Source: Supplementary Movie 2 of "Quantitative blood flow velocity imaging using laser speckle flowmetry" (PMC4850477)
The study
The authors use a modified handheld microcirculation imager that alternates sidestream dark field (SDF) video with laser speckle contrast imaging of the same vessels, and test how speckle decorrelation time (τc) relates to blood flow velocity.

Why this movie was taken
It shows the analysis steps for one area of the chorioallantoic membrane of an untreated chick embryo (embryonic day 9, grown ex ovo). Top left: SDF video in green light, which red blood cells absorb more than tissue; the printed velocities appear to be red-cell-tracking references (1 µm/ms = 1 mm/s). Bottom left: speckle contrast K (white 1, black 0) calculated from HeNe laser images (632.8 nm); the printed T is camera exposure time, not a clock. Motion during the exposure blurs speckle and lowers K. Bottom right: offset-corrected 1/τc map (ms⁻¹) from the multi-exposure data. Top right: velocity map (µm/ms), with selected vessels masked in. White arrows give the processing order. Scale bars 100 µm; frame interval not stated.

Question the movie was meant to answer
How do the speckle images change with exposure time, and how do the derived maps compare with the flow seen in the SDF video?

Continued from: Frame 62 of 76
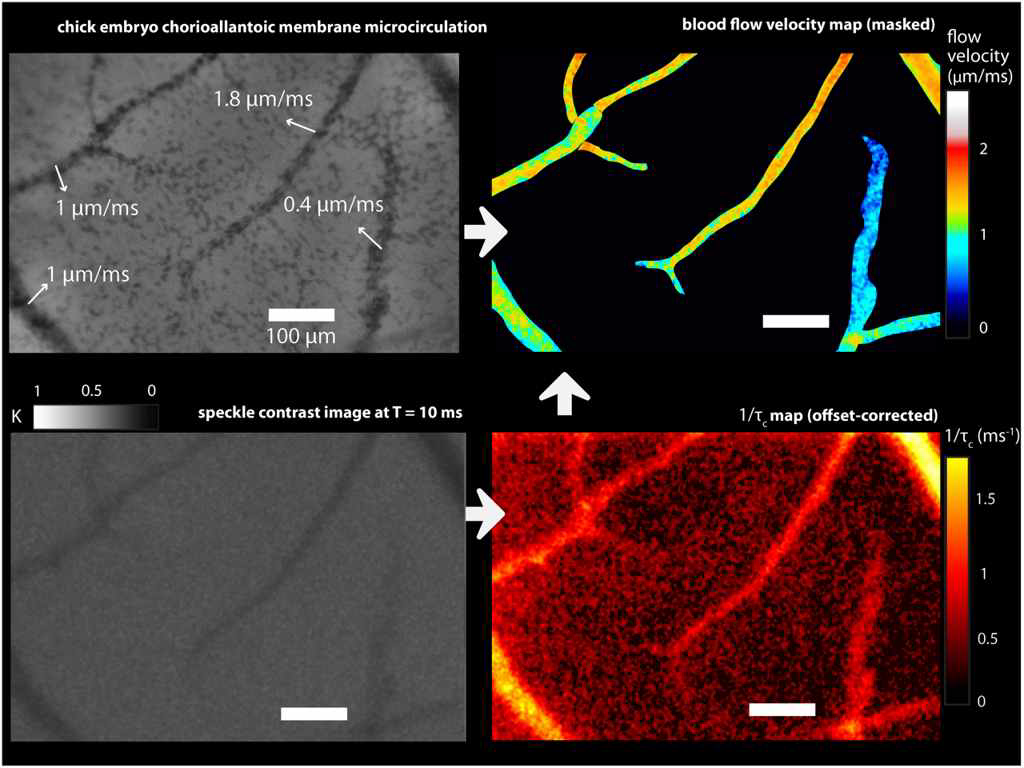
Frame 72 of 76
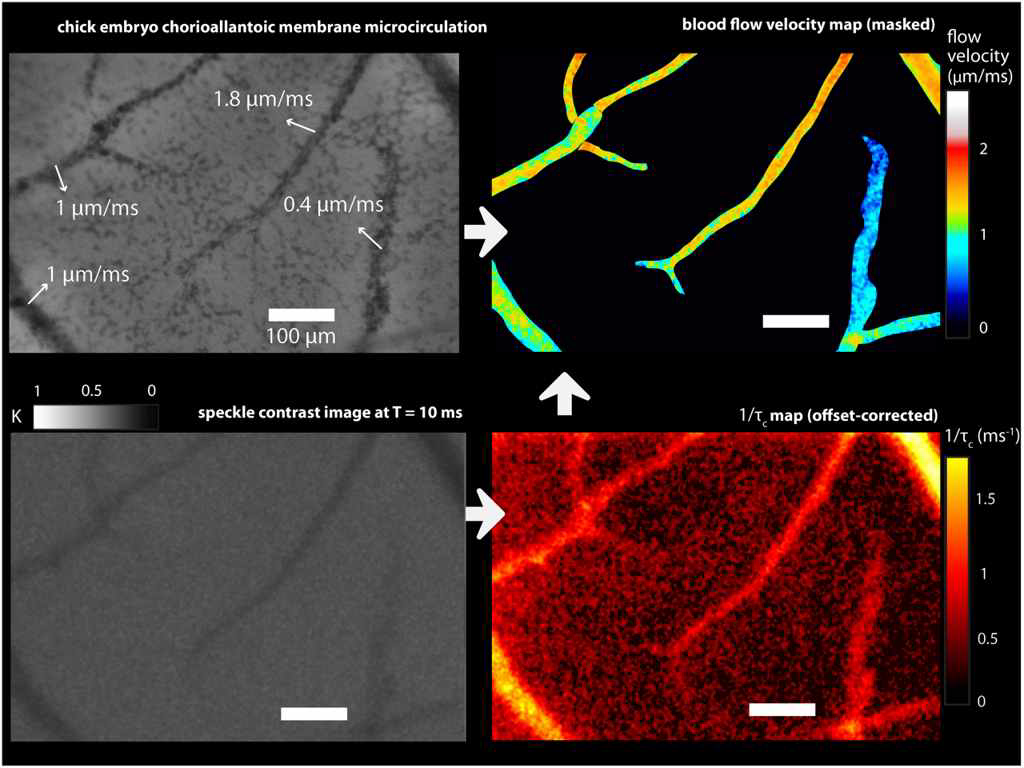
The plexus delivers fewer red cells to the central venule for part of this interval: the fork's limbs and the column next to them become sparse, loosest near frames 67–69, and by frame 72 the column is narrow and fairly continuous but still thin toward a weakly marked fork. Plexus speed dips near frame 69 and recovers, so both cell number and pace are fluctuating in open vessels. Some cells look elongated along the vessel. They are probably the oval, nucleated red cells of birds seen side-on or lined up by flow (separate dark cells in the plexus measure roughly 12 by 7 µm), though motion during the SDF exposure could also stretch them. The left side branch and slow arteriole stay well filled, and calibres hold.

The velocity map rises along the central venule, from about 1.1 µm/ms at the fork to 1.6 farther along, as expected if more capillaries join a vessel of nearly constant width. The cells' own steps grow less, by roughly 15%, so weak scattering near the thin fork may exaggerate the gradient. Compared with tracking, the map reads about 0.75 against 0.4 in the slow arteriole, 1.1 against 1 at lower left, and 1.4 against 1.8 centrally: the order is right but the range is compressed.

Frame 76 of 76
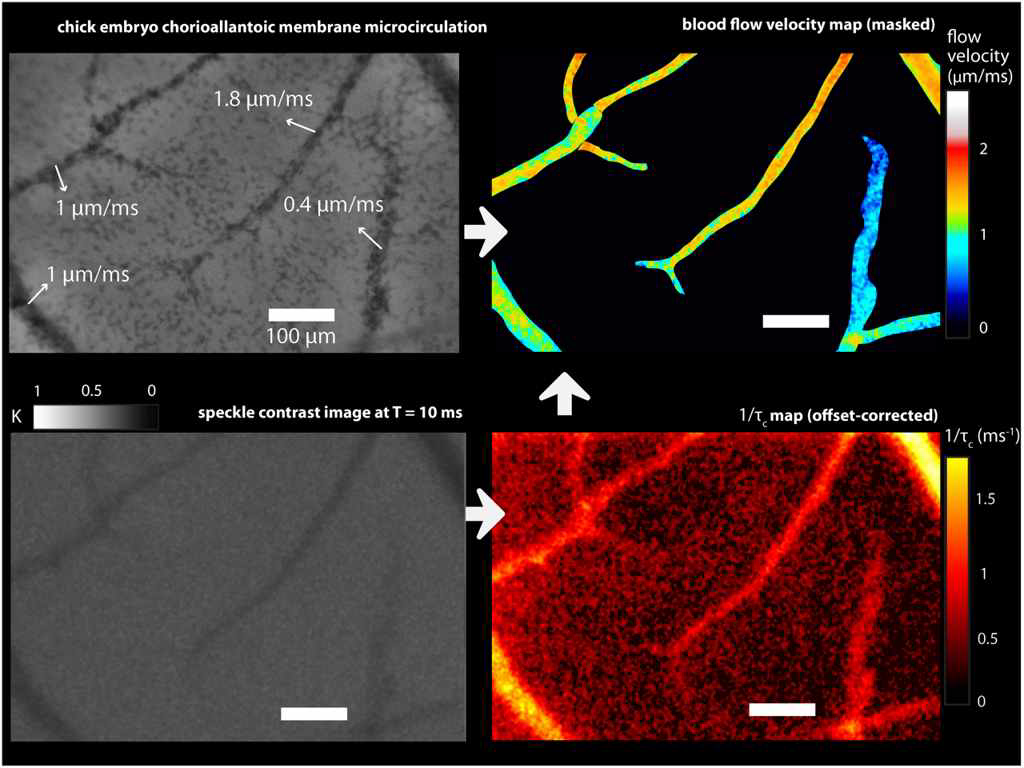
Red cells again fill the central venule's fork. A dense group first crowds one limb, then reaches the meeting point, and at the last frame cells occupy the fork, outline both limbs and lead into the column, which had been broken just beyond the fork. This order follows the flow measured throughout, from capillaries through the limbs into the venule, and shows a packet of cells leaving the exchange bed.

Beyond the fork, a short twig on the central venule is marked by cells, as it was at the start of the interval. Its cells step toward the venule, so it is a small tributary draining neighbouring capillaries. It is outside the velocity mask and indistinct in the 1/τc map, so the maps describe the larger vessels better than the exchange bed.

The mesh at the slow arteriole's head is well outlined at the same time, so supply and drainage of the plexus both continue. Calibres hold, and the 10 ms K still and both maps are unchanged.

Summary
The chorioallantoic membrane is the embryo's breathing surface. Arterioles feed a flat capillary plexus, where red cells exchange gas, and venules collect the blood. The red cells' steps between frames show both sides of this circuit. The left stem divides into branches that carry cells into the plexus, and the slow 0.4 µm/ms vessel carries them toward the mesh at its head, so both are arterioles. Plexus flow converges on the central vessel, whose limbs carry cells into the fork and away along it, so it is a venule. Flow direction in the large corner vessels was not resolved. From frame 1 to 76 (interval not stated) vessel courses and calibres showed no sustained change, but plexus cells sped up and slowed about every 10 frames, probably with the heartbeat. Red-cell filling also varied: the mesh at the slow arteriole's head emptied around frames 22–30 and refilled by frame 37, the left side branch thinned by frame 37 and filled again by frame 47, and packets of cells left through the central fork at frames 51–52 and 75–76. Speckle exposure stepped from 1 to 5 ms at frame 27 and to 10 ms at frame 52, with one still image per exposure.

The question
Partly answered. Longer exposure collects more red-cell motion, so K falls everywhere: in tissue from about 0.62 to 0.45 to 0.31, and in the central venule from 0.60 to 0.41 to 0.27. Vessels are barely visible at 1 ms (frames 1–26), distinct at 5 ms (27–51), and more completely traced at 10 ms (52–76), although the gap between central venule and tissue does not widen after 5 ms. The 1/τc map reproduces the larger vessels' layout but ranks thick vessels above the faster central one. The velocity map restores the order of the tracked speeds but compresses their range: about 0.75 against 0.4 µm/ms in the slow arteriole, 1.1 against 1 at lower left, 1.3 against 1 in the left stem, and 1.4 against 1.8 centrally. Both maps are finished and static from frame 1, cover one area, and poorly resolve the plexus, so response to changing flow remains untested.

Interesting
1. Small channels empty and refill with red cells without visible calibre change. Uneven red-cell sharing at branch points is the likely cause; in artificial networks such sharing makes cell content uneven and can leave branches without cells [PMC6941945]. I am confident of the fluctuation, less of its cause. High-speed imaging with labelled red cells and plasma would test it.

2. Cells in the mesh between the slow arteriole's head and the central venule move from one toward the other. These may be short supply-to-drain routes that reduce exchange time. Confidence is moderate for the direction, lower for an unbroken path. Tracking single labelled cells with confocal depth sections would decide.

3. The slow arteriole's column ends bluntly near its junction for most of the movie, and the vessel it joins is blurred in SDF yet clear in the 1/τc map. It probably rises from a deeper artery and spreads beneath the surface: veins lie above arteries here, and terminal arterioles are widened and sawtooth-edged [PMC6303259]. Confidence is moderate. Refocusing or optical coherence tomography would test it.

